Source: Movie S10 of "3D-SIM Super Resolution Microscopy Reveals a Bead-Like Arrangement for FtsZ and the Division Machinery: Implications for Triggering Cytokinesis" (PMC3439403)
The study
The authors use 3D fluorescence microscopy of live and fixed Bacillus subtilis and Staphylococcus aureus to examine how FtsZ, a tubulin-like protein, is arranged in the Z ring at the division site.

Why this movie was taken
The strain whose only FtsZ is FtsZ-GFP cannot be used at 45°C, the temperature needed for a later test with a division mutant. This movie examines the alternative strain, SU568, which has normal native FtsZ plus a second, inducible copy of FtsZ-GFP expressed at a low level (0.005 mM IPTG). Live B. subtilis, no division mutation, grown in PAB medium at 37°C. Grey/white signal is FtsZ-GFP; cell outlines are not labelled. Conventional wide-field images (OMX Blaze), deconvolved, shown as one tilted 3D view of a field with several Z rings. Box axes are in µm (X about 13-22, Y about 11-30, Z from 0 to just over 2). One image every 10 s over 1 min; 6 frames. The coloured bar at lower right marks time; no clock is printed.

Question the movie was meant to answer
When FtsZ-GFP is a second copy, how is its signal distributed around each Z ring, and does that distribution stay the same or change over about a minute?

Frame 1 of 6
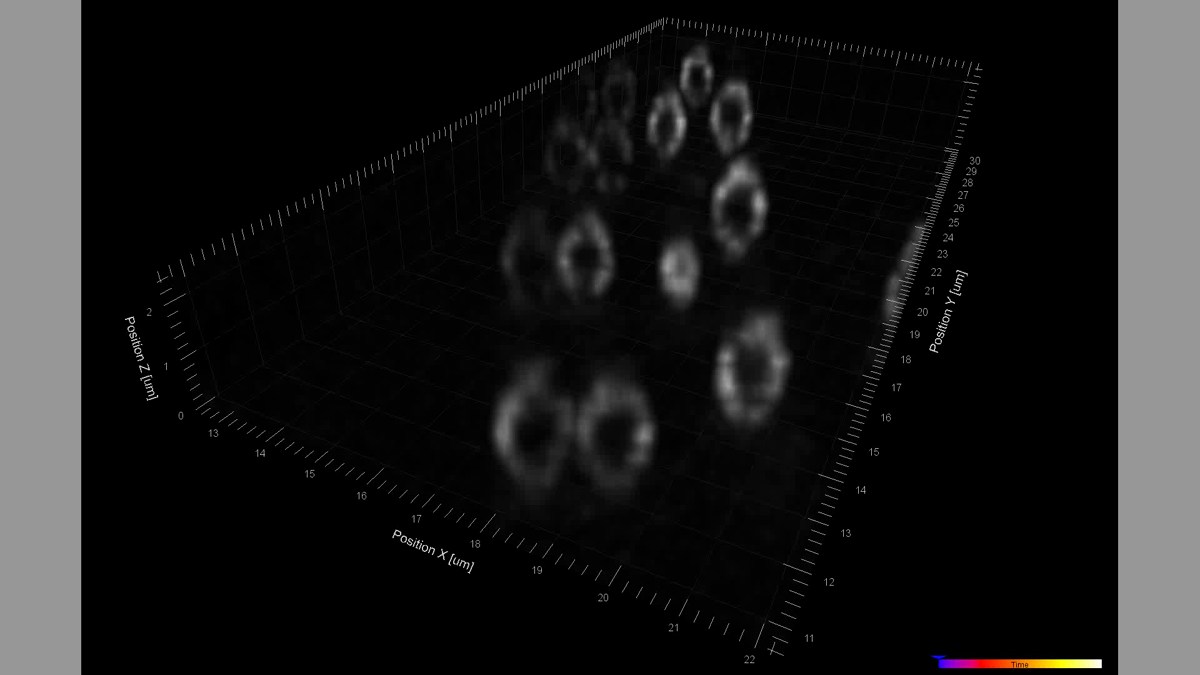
Each ring here is a Z ring, the scaffold a rod-shaped B. subtilis cell builds across its middle before dividing. FtsZ binds GTP and polymerises into short protofilaments, which FtsA and SepF tether to the inner membrane; the ring then recruits the enzymes that build the septum and narrows as the septum grows inward. GTP hydrolysis keeps the filaments turning over, with subunit exchange around ten seconds in earlier work (PMC5979038), so 10 s sampling should catch rearrangements, though not every step. In SU568, native FtsZ supports division while a little FtsZ-GFP co-assembles as a tracer. The test is whether this tracer is spread evenly around each ring and whether its pattern holds over a minute.

At the start, about fourteen cells have assembled rings, most with open, dark centres, as expected of FtsZ held at the membrane before much constriction. FtsZ-GFP is already uneven: brighter patches alternate with weaker stretches, clearest in the nearest cells. The lower arc is weak in every well-resolved ring, so that part is probably Z blur; differences between opposite flanks, such as the nearest left-hand cell's strong outer flank, are better evidence of where FtsZ lies. One mid-field cell has a small, compact ring whose centre is only partly dimmer, probably well into constriction. The fainter rings towards the back probably contain less FtsZ-GFP, through earlier assembly or lower expression.

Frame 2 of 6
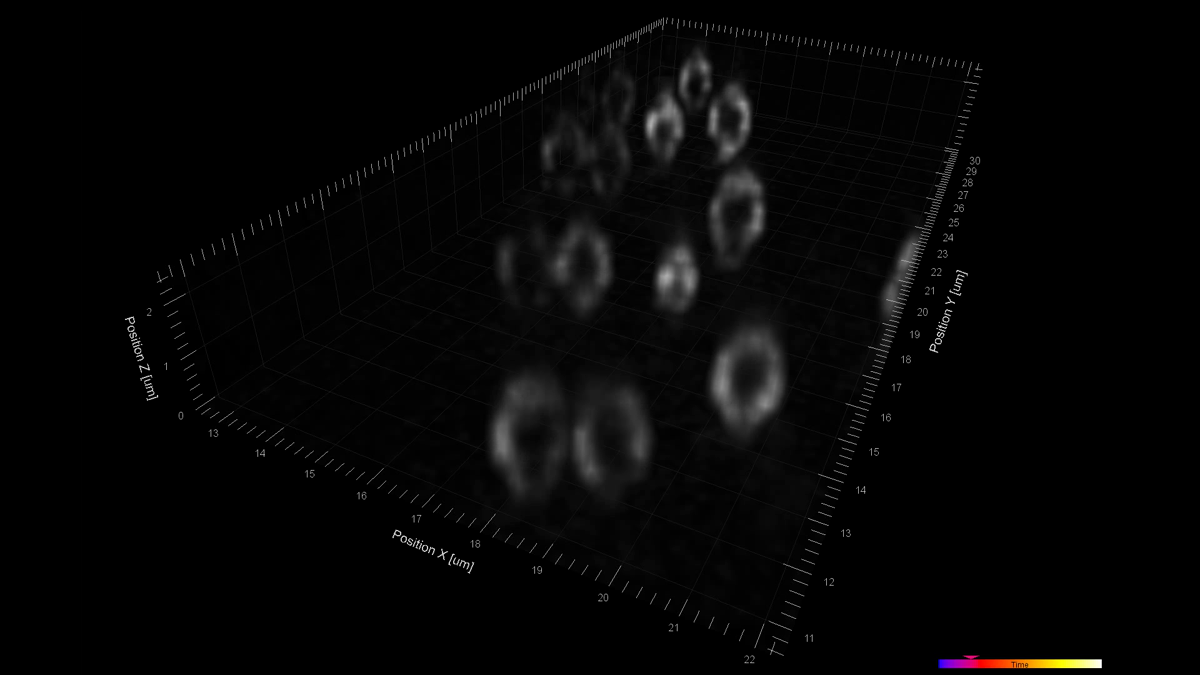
Within ten seconds FtsZ-GFP has redistributed within several Z rings while the rings keep roughly their size, so subunits are probably being rearranged around the circumference without measurable constriction. In the nearest pair, the right-hand cell's outer-flank patch dims by about a quarter and its upper arc by nearly half, while the lower part of the flank facing its neighbour gains signal, leaving that flank slightly the stronger; the neighbour keeps its bright outer flank. The large ring to their right becomes more continuous and gains signal at its lower right, though its left flank stays the brightest part. The small mid-field ring resolves into several patches around a fainter centre.

GTP-driven exchange could do this, with protofilaments losing subunits in one place and growing in another. Later work showed FtsZ filaments treadmilling around the division site at about 30 nm/s (PMC8079713), or some 0.3 µm per interval, but 10 s sampling cannot separate this from local exchange. The whole field shifts slightly together, so focus or deconvolution may contribute; bleaching alone would not move the brightest flank.

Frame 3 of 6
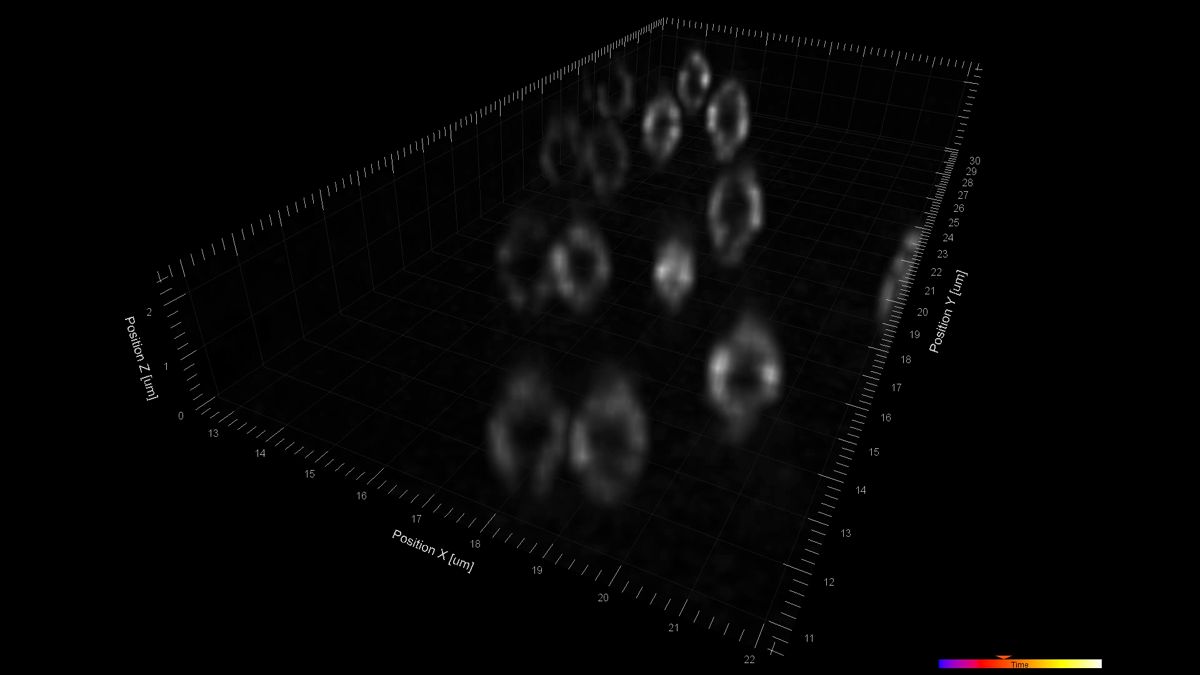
FtsZ-GFP keeps rearranging within Z rings of nearly constant size, now gathering into patches where it had been more even. The large ring right of the nearest pair shows this best: its left flank stays bright, while the signal that stood at its lower right has faded and a patch now stands higher on the right flank. That is about an eighth of the circumference, roughly 0.3-0.4 µm if the cell is about 0.9 µm wide, so one treadmilling bundle could have covered it in 10 s, but loss at one site and growth at the next would look the same. Wide-field blur along Z favours side flanks, but does not explain a shift along one of them.

Neighbouring cells behave differently, which argues against bleaching or one field-wide focus shift. The nearest left-hand cell's outer flank loses about 40% of its signal while its partner keeps its inner-flank patch; further back, one ring strengthens by about 40% on the flank facing its faint neighbour. Each ring is probably exchanging subunits independently, with local assembly and loss out of balance.

The centre of the small mid-field ring partly fills in between two flank patches. Septum growth takes minutes, so this is probably redistribution or blur, not sudden closure.

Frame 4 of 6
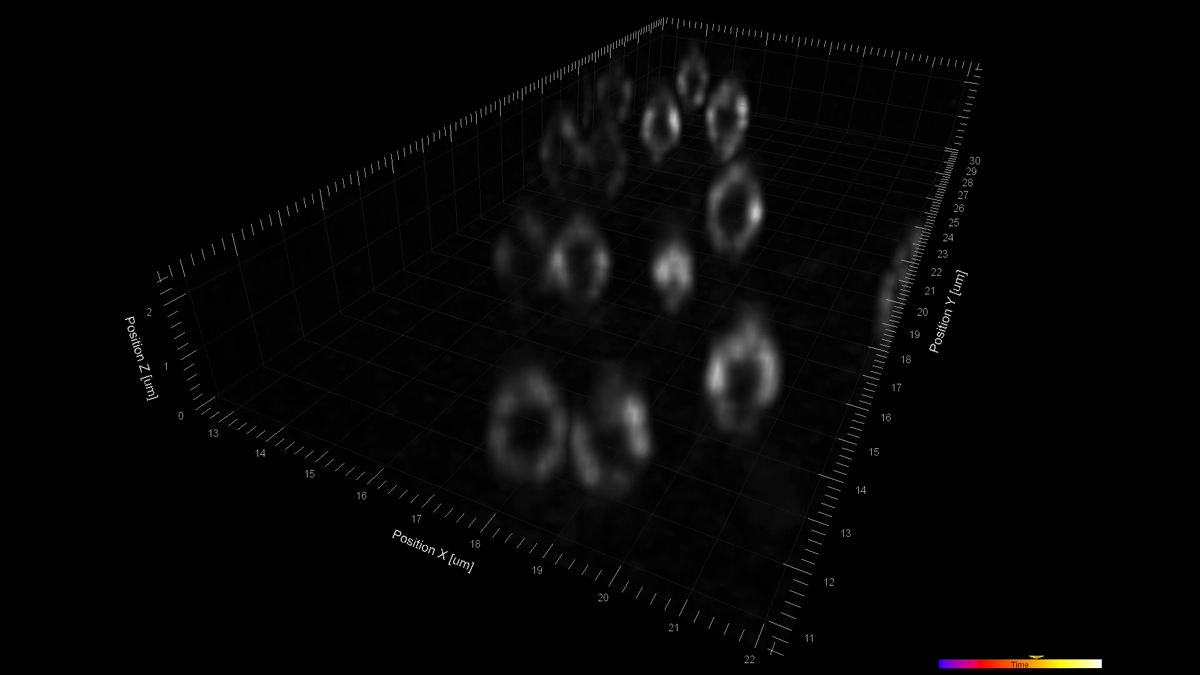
FtsZ-GFP can build up again in a part of the Z ring where it had thinned. The nearest right-hand cell, whose outer-flank patch faded after the first frame, now has its strongest signal there, up by about 80% in ten seconds and extending onto the upper outer arc, while its inner flank is about 20% weaker and the upper arc is faint. Half the circumference of a *B. subtilis* cell is over 1 µm, too far for one patch to treadmill in 10 s at the known speed. The outer flank had never emptied, so more likely filaments already there grew or gathered more polymer while others shortened elsewhere, fed by the shared cytoplasmic pool.

Its left-hand neighbour does the opposite, evening out into a nearly continuous ring. The large ring to the right spreads its two patches into longer arcs, while the ring behind it adds about a third to its right flank, now one bright spot. Such opposed changes are hard to explain by bleaching or a common focus shift. Ring sizes hold, so the redistribution still comes without measurable constriction; the small ring stays compact.

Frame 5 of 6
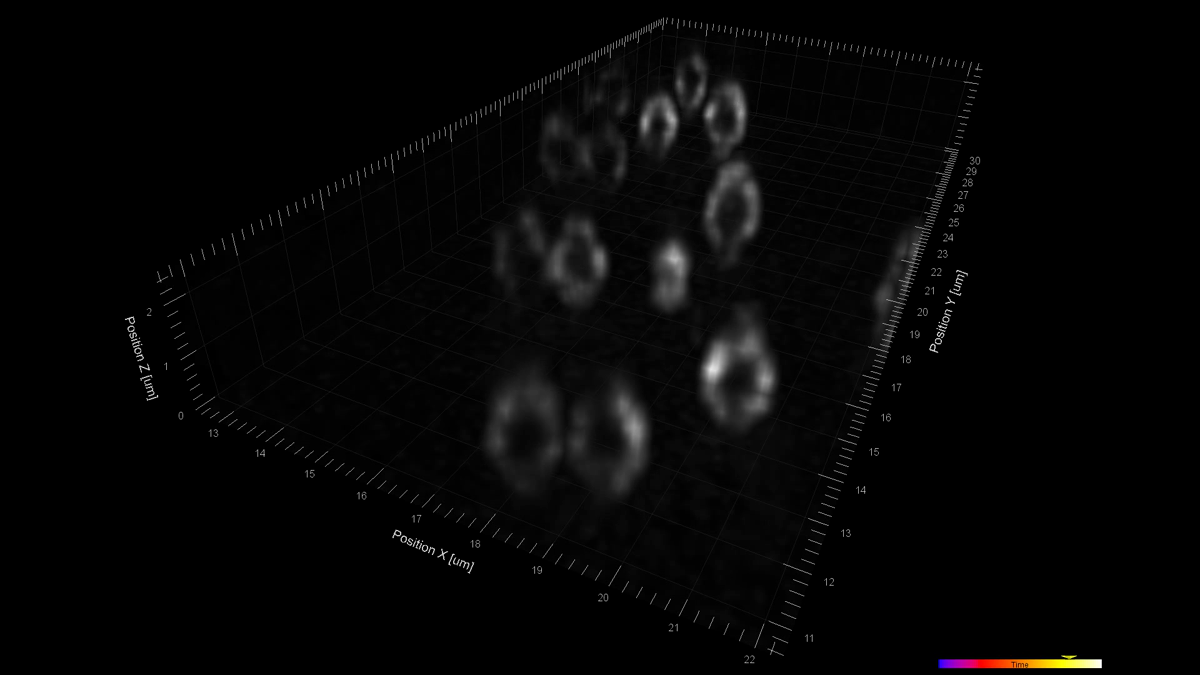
FtsZ-GFP patches do not all last equally long. The ring behind the large right-hand one loses the bright spot on its right flank, which falls by nearly half and leaves both flanks about equal, so that accumulation dispersed within about ten seconds, close to the known subunit exchange time. The nearest right-hand cell instead keeps its outer-flank patch, now drawn into a longer arc while its inner flank weakens further. The large ring's left flank, its brightest or joint-brightest part since the start, is strongest now, as the opposite flank breaks into smaller patches. Persistent patches need not contain the same molecules: filaments could exchange subunits while assembly and loss there stay roughly balanced.

Behind the nearest pair, one ring gains signal along its weak lower arc. The small mid-field ring changes from a broad cluster into two stacked lobes, the upper one brighter, which looks like rearrangement rather than measurable closure. The nearest pair is blurrier, so part of its smoothing may be focus, but that cannot easily explain the sharper contrast in the large ring.

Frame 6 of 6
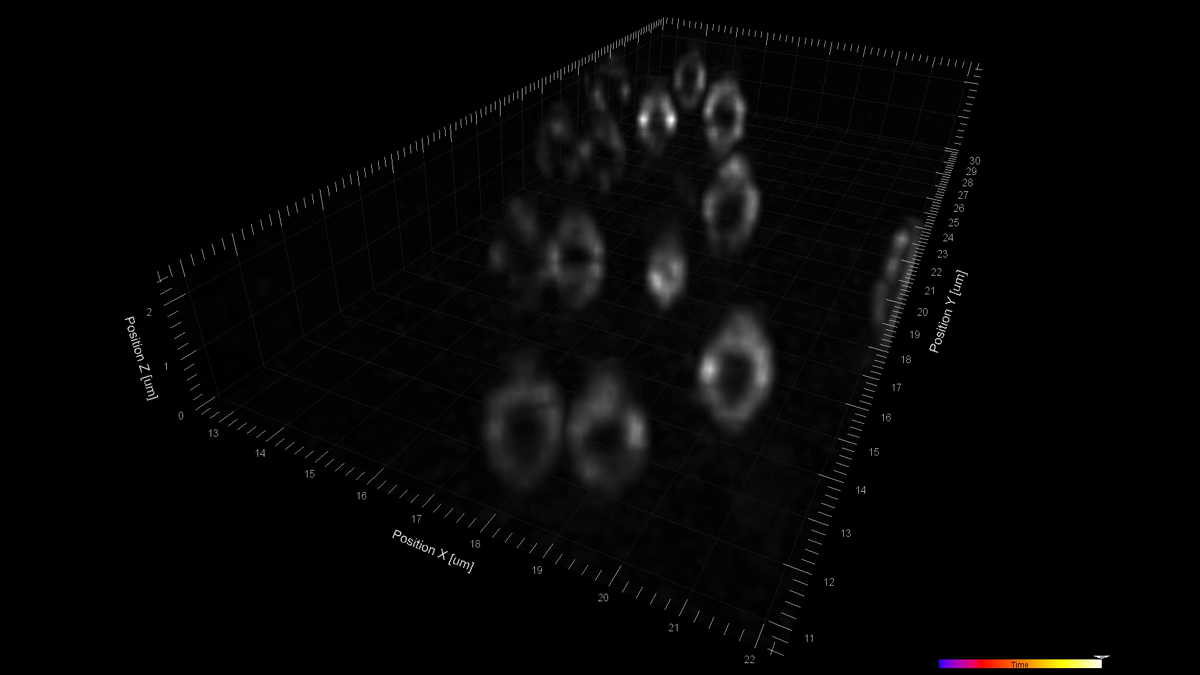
FtsZ-GFP is still being redistributed at the last time point, and the Z rings still show no measurable narrowing. In the large ring, the left-flank patch persists but shrinks to a compact spot, while the broken right flank joins into a continuous arc, as if filaments filled the gaps. The nearest right-hand cell keeps a shorter outer-flank patch and regains signal along its upper and inner arcs. Far back, one ring concentrates signal into two opposite spots; Z blur favours those flanks, but nearby rings do not brighten in the same way.

The small mid-field ring shows a faint centre between patches, so its earlier filling was not septum closure. Across seven well-resolved rings, width changed by -8 to +6% over the 50 s, with a mean near zero. Full constriction took about 15 min in rich medium in later work (PMC8079713), so a constricting ring might lose only about 5%, too little to tell here.

Over these 50 s, the tracer is therefore uneven and changing even with native FtsZ present, so patchiness does not require FtsZ-GFP to be the only FtsZ. That makes SU568 a plausible substitute for the later test, assuming the tracer follows total FtsZ. These images cannot separate treadmilling from local exchange, and noise sharpened by deconvolution may add to single-frame differences.

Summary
In dividing *B. subtilis*, FtsZ polymers tethered to the membrane form the Z ring, which directs septum building. In SU568, native FtsZ supports division and a little FtsZ-GFP reports where the polymer lies. At 0 s, about fourteen cells have rings, mostly open, with FtsZ-GFP already uneven around them. Over the next 50 s the tracer shifts around rings whose width shows no consistent change. The nearest right-hand cell's outer-flank patch dims by 10 s, then builds to more than its starting level at 30 s and stays the strongest part to 50 s; its left-hand neighbour starts with a strong outer flank and is nearly even by 30 s. The large ring beside them is most continuous at 10 s and shows two flank patches at 20 s, yet its left flank is brightest or joint-brightest throughout. The ring behind it brightens into a spot on its right flank at 30 s and loses it by 40 s. The small ring rearranges without measurable closure. GTP-driven subunit turnover, known from other work, probably drives these changes, while septum growth is too slow to show.

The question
As a second copy, FtsZ-GFP is unevenly distributed around most clearly resolved Z rings, and the pattern changes within about ten seconds. The best evidence is a changing balance between opposite flanks that then holds for several frames: the nearest right-hand cell (frames 1 to 6, strongest step between 3 and 4) and its left-hand neighbour (frames 2 to 4). Single-frame events, such as the spot in frame 4 behind the large ring, are weaker evidence. The movie supports an uneven, changing tracer, but only partly shows how uneven and how fast. On average the side flanks are about 1.3 times the ring mean and the lower arc about 0.6, a bias shared by the rings that probably comes from Z blur. Rings change independently, which argues against bleaching or a common focus shift, but noise amplified by deconvolution would also differ from ring to ring, and no fixed-cell control is shown. The pattern differs about as much after 10 s as after 50 s, so the rate is not resolved. The movie cannot show total FtsZ, how subunits move, or whether the sole-copy strain behaves identically.

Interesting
First, the large ring's left flank stays brightest or joint-brightest for all 50 s, several times the known subunit exchange time, while a spot in the ring behind disperses within 10 s. Some sites may favour filament bundling or membrane anchoring, or the long-lived patch may be chance. Confidence is moderate that it persists and low on the cause, with so few examples. Faster imaging with labelled FtsA, SepF or ZapA would test this, and photobleaching would show whether its subunits exchange.

Second, the small ring keeps rearranging, with its centre partly filling and clearing. FtsZ turnover may therefore continue late in constriction. Confidence is moderate for the rearrangement and low for the stage, since membranes are unlabelled. A membrane dye and longer imaging would show whether this ring closes.

Third, neighbouring rings differ persistently in brightness, most clearly the faint, broken ring beside a brighter one behind the nearest pair. This could mean different ring maturity or uneven induction of the GFP copy. I am confident of the difference, not its cause. Measuring whole-cell GFP against ring GFP, with total FtsZ immunostaining, would separate them.

